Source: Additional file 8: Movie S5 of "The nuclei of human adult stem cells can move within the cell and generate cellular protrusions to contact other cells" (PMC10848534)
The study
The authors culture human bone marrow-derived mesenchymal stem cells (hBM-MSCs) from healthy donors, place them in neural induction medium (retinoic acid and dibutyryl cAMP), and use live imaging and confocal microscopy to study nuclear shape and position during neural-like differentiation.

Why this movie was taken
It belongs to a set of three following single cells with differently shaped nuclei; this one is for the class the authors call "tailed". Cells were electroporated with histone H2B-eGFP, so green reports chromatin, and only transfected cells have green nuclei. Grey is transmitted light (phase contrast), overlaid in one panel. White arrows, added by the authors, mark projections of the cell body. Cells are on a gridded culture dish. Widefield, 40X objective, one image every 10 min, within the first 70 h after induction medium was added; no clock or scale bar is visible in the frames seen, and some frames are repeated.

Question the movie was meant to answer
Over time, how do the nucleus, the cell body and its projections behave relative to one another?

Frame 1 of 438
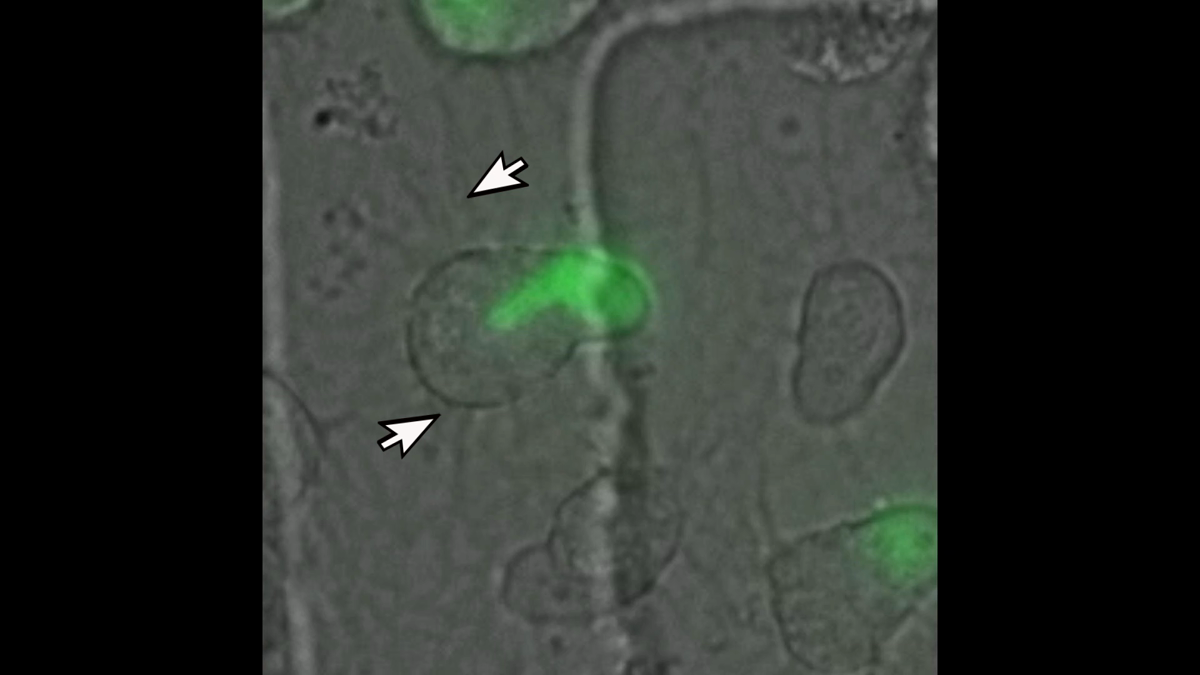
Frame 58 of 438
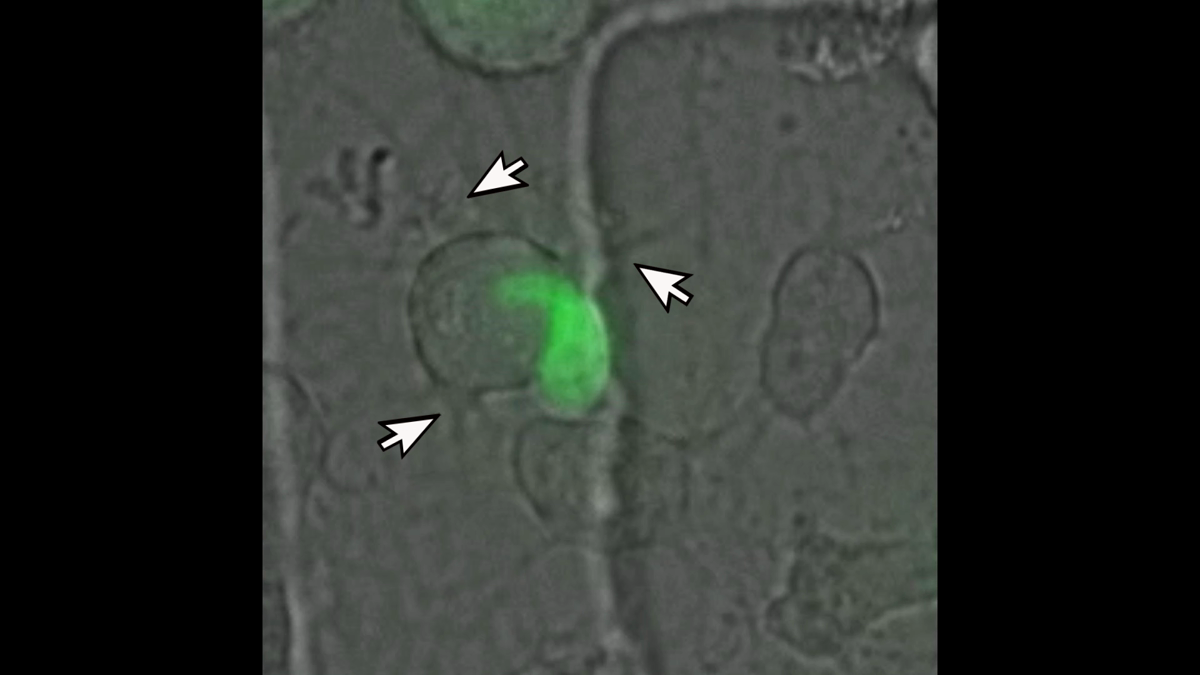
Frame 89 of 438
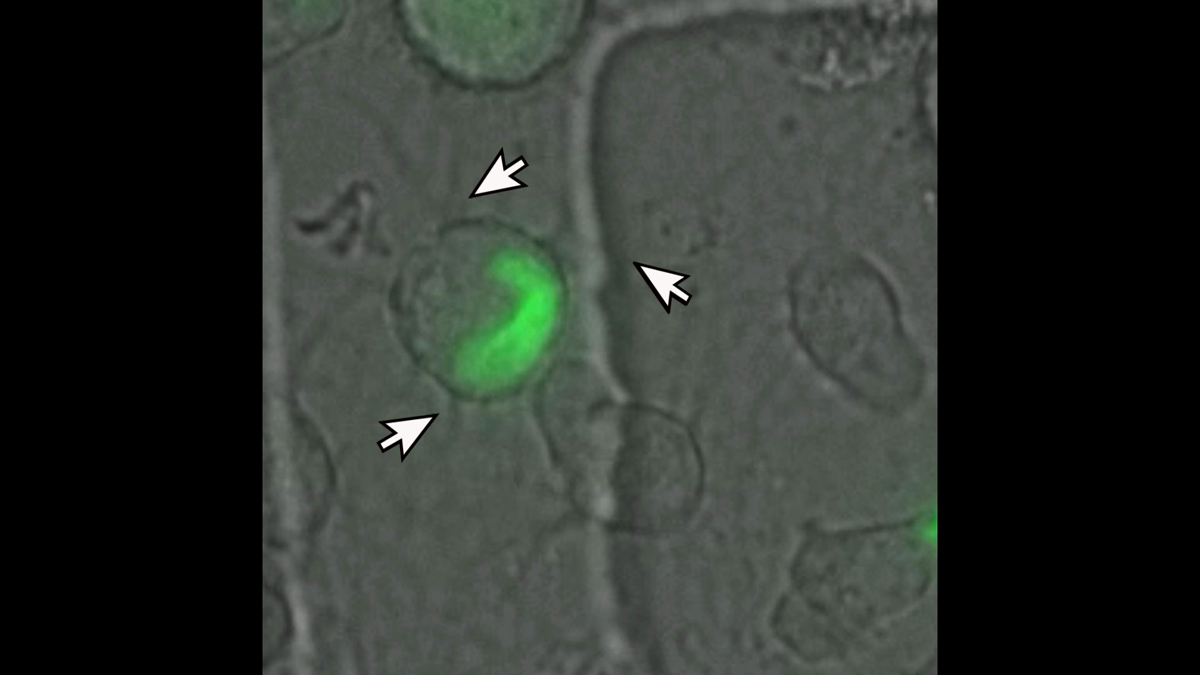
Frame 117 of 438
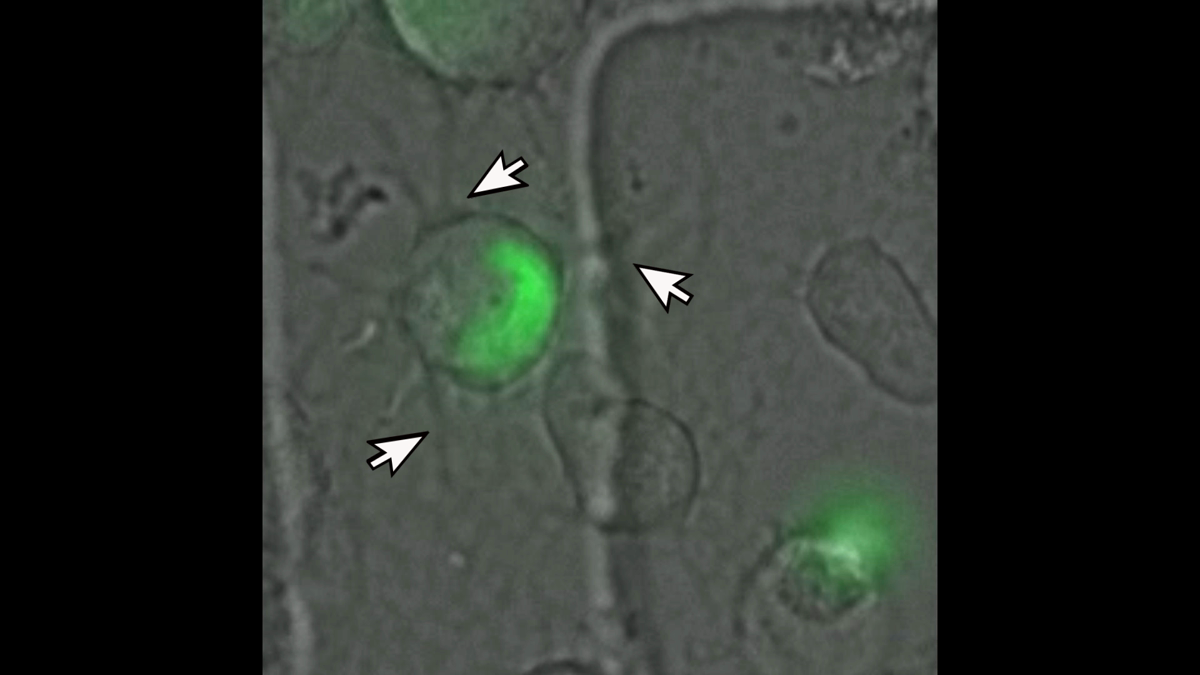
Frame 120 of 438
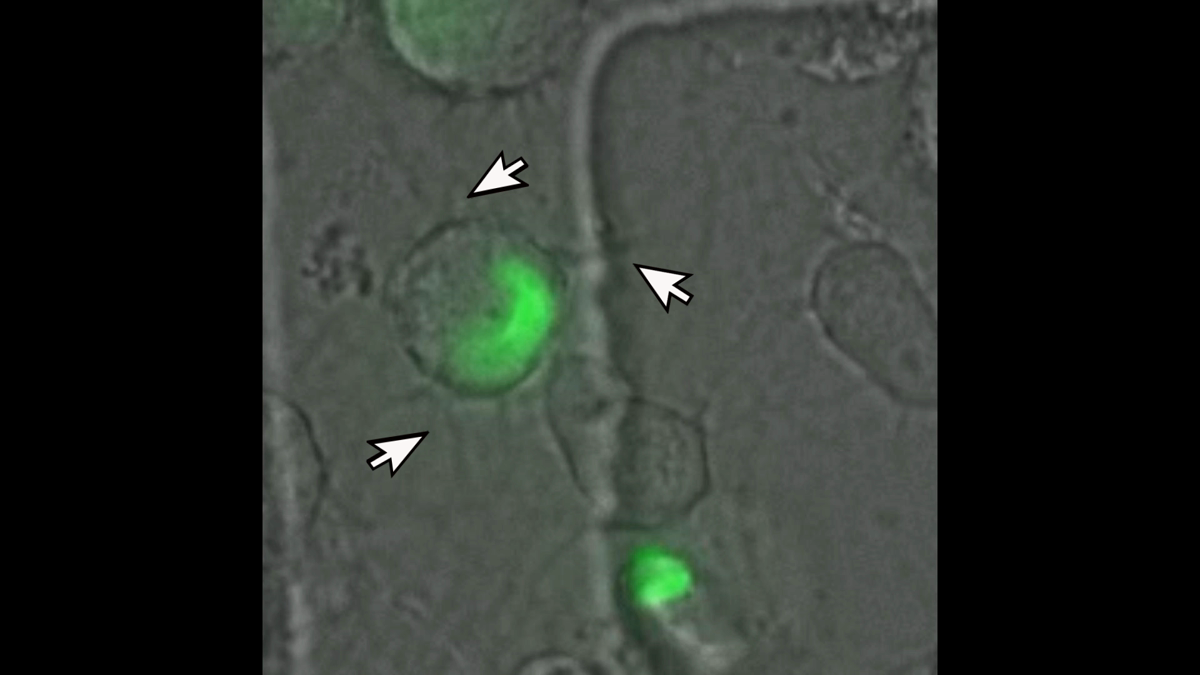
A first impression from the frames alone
The neighbour's lobe seems to sweep around its body in the same rotational sense as the labelled nucleus. Seen: the lobe or extension points down and away from its later side early on (frame 1), sideways across the grid line (25-50), obliquely upward along the line (75-187), up (195-237), toward the far upper side (249-274), away from the line (289-358) and finally down and away (386-436). The notes describe these as separate lobes and retractions, but in order they form most of a turn in the same sense as the central nucleus. Inference: both cells may share a chiral cortical or cytoskeletal drive, and the lobe may be the counterpart of the central cell's bulge. Crossing the grid line, possible overlapping outlines early on and persistent migration could imitate this.

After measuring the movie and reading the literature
A cell's bulge circles like its neighbour's nucleus
In a film of rounded human stem cells, an unlabelled cell's single bulge, which may hold its nucleus, travels clockwise about two thirds of the way round the cell in 11.5 hours while the labelled nucleus next door makes just over one clockwise turn, but four of the eight cells I could score turn the other way or reverse, so no shared handedness is shown.

The proposed common handedness fails the test the first reader set for it. Of eight cells that could be scored in six movies, four made long clockwise sweeps, and four turned anticlockwise by about 60 degrees or more at some stage. One of those four lies in this very field: the bean-shaped cell's lobe swings about 59 degrees anticlockwise. The others are the upper cell of Movie S2, which goes clockwise and then back, Movie S3 and the bright nucleus of Movie S15, which goes from top to left and then crosses the cell. These four are estimates by eye. Nuclear labelling of the neighbour and cytoskeletal perturbation cannot be tested from the files.

The observation itself is sound. The movie holds 70 unique images. Across them one lobe of one unlabelled neighbour moves from lower left to left, up, right and lower right. By hand and not blind, it turns 243 degrees clockwise in 11.5 h, with backslides of at most 16 degrees; eight of nine 80-minute blocks agree, and it nearly stops at the end. The labelled nucleus beside it turns about 410 degrees clockwise, though with an apparent backslide of 78-102 degrees near 3 h that I attribute, without proof, to tracking. The two are not coupled: step and block correlations are near zero and the detrended correlation is -0.32.

The lobe probably contains the nucleus: it looks smooth against a granular body, and stained cells show DNA in such protrusions. That is inference. What drives it is untested. The paper describes these protrusions as nearly free of actin filaments with tubulin at the rim, so an actin drive is not favoured. Rotation of the neighbour's whole body is unlikely but not excluded.

What is left for chirality is that all four sweeps of at least 240 degrees (two here, S4, S6) were clockwise. The threshold was chosen afterwards, the cells were selected by the authors, and chance gives such agreement one time in eight.

The source paper shows this field in Fig. S3B but annotates only the central nucleus; the figures opened (1, 3, 5, 7, S3, S4) plot no angle or direction. The same group had already reported nuclei moving rapidly around the cell. Consistent clockwise nuclear rotation is known in Caco-2 cells, a different geometry.

Verdict: a real, well-resolved example of a known behaviour; the handedness idea is not supported, about 8% likely.

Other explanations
1. Shared intrinsic chiral drive (about 8%). For: all four sweeps of at least 240 degrees are clockwise (S5 nucleus, S5 neighbour, S4, S6). Against: that cut-off is post hoc, 4 of 4 has two-sided p = 0.125, the cells are author-selected, and 4 of 8 scoreable cells show anticlockwise runs. A weak bias is not excluded.
2. Whole-cell rotation or migration carrying a fixed lobe (about 7%). For: the body shifts right. Against: a shift alone does not turn a lobe 243 degrees; a lower-left fibre stays in place in frames 64-101. The paper argues against rotation only for the annotated cell. I did not track fibres throughout, so not excluded.
3. Contact or mutual sensing of the two cells, the authors' general idea (about 5%). For: lobe near or touching the central cell around frames 64-139; Fig. 7 shows nuclei meeting in other cells. Against: no correlation and turning continues after they separate.
4. Several unrelated lobes or overlapping outlines: rejected by image-by-image tracking.
5. Rotating blebs (circus movements): remembered as much faster; searches found no accessible comparison, so untested against literature.

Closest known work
Nearest: PMC9712539 (opened in passages). Same group and cells: the kidney-shaped nucleus 'began to move rapidly around the cell' (its Fig. S5, Video S8, not viewed). Same: circling nuclei and nuclear protrusions. Left as new: only an angle measurement and the sense of turning of two adjacent cells.
PMC10848534 (opened in passages): the source; repositioning and protrusions reported, not direction or the neighbour.
PMC12387757 (opened in passages): isolated Caco-2 nuclei rotate clockwise seen dorsally, none anticlockwise, with actomyosin as driver; cites anticlockwise rotation in human fibroblasts and an achiral model giving either sense equally. Differs: spread epithelial cells, nuclear spin with cytoplasmic circulation.
PMC6527183, PMC10942803 (abstracts only): chirality on micropatterns, other cell types.

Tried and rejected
Unrelated lobes or an overlapping cell: rejected by following every unique image. Coupled turning: no step or block correlation. A strict clockwise rule: rejected by the bean cell, S2, S3 and S15. Green cells at the top and left edges: cut by the frame, not scoreable. Finer S3 tiles missed the nucleus because of the crop, so S3 is scored only from the coarse sheet. S2, S3, S15 and the bean cell are eye estimates, not tracked.

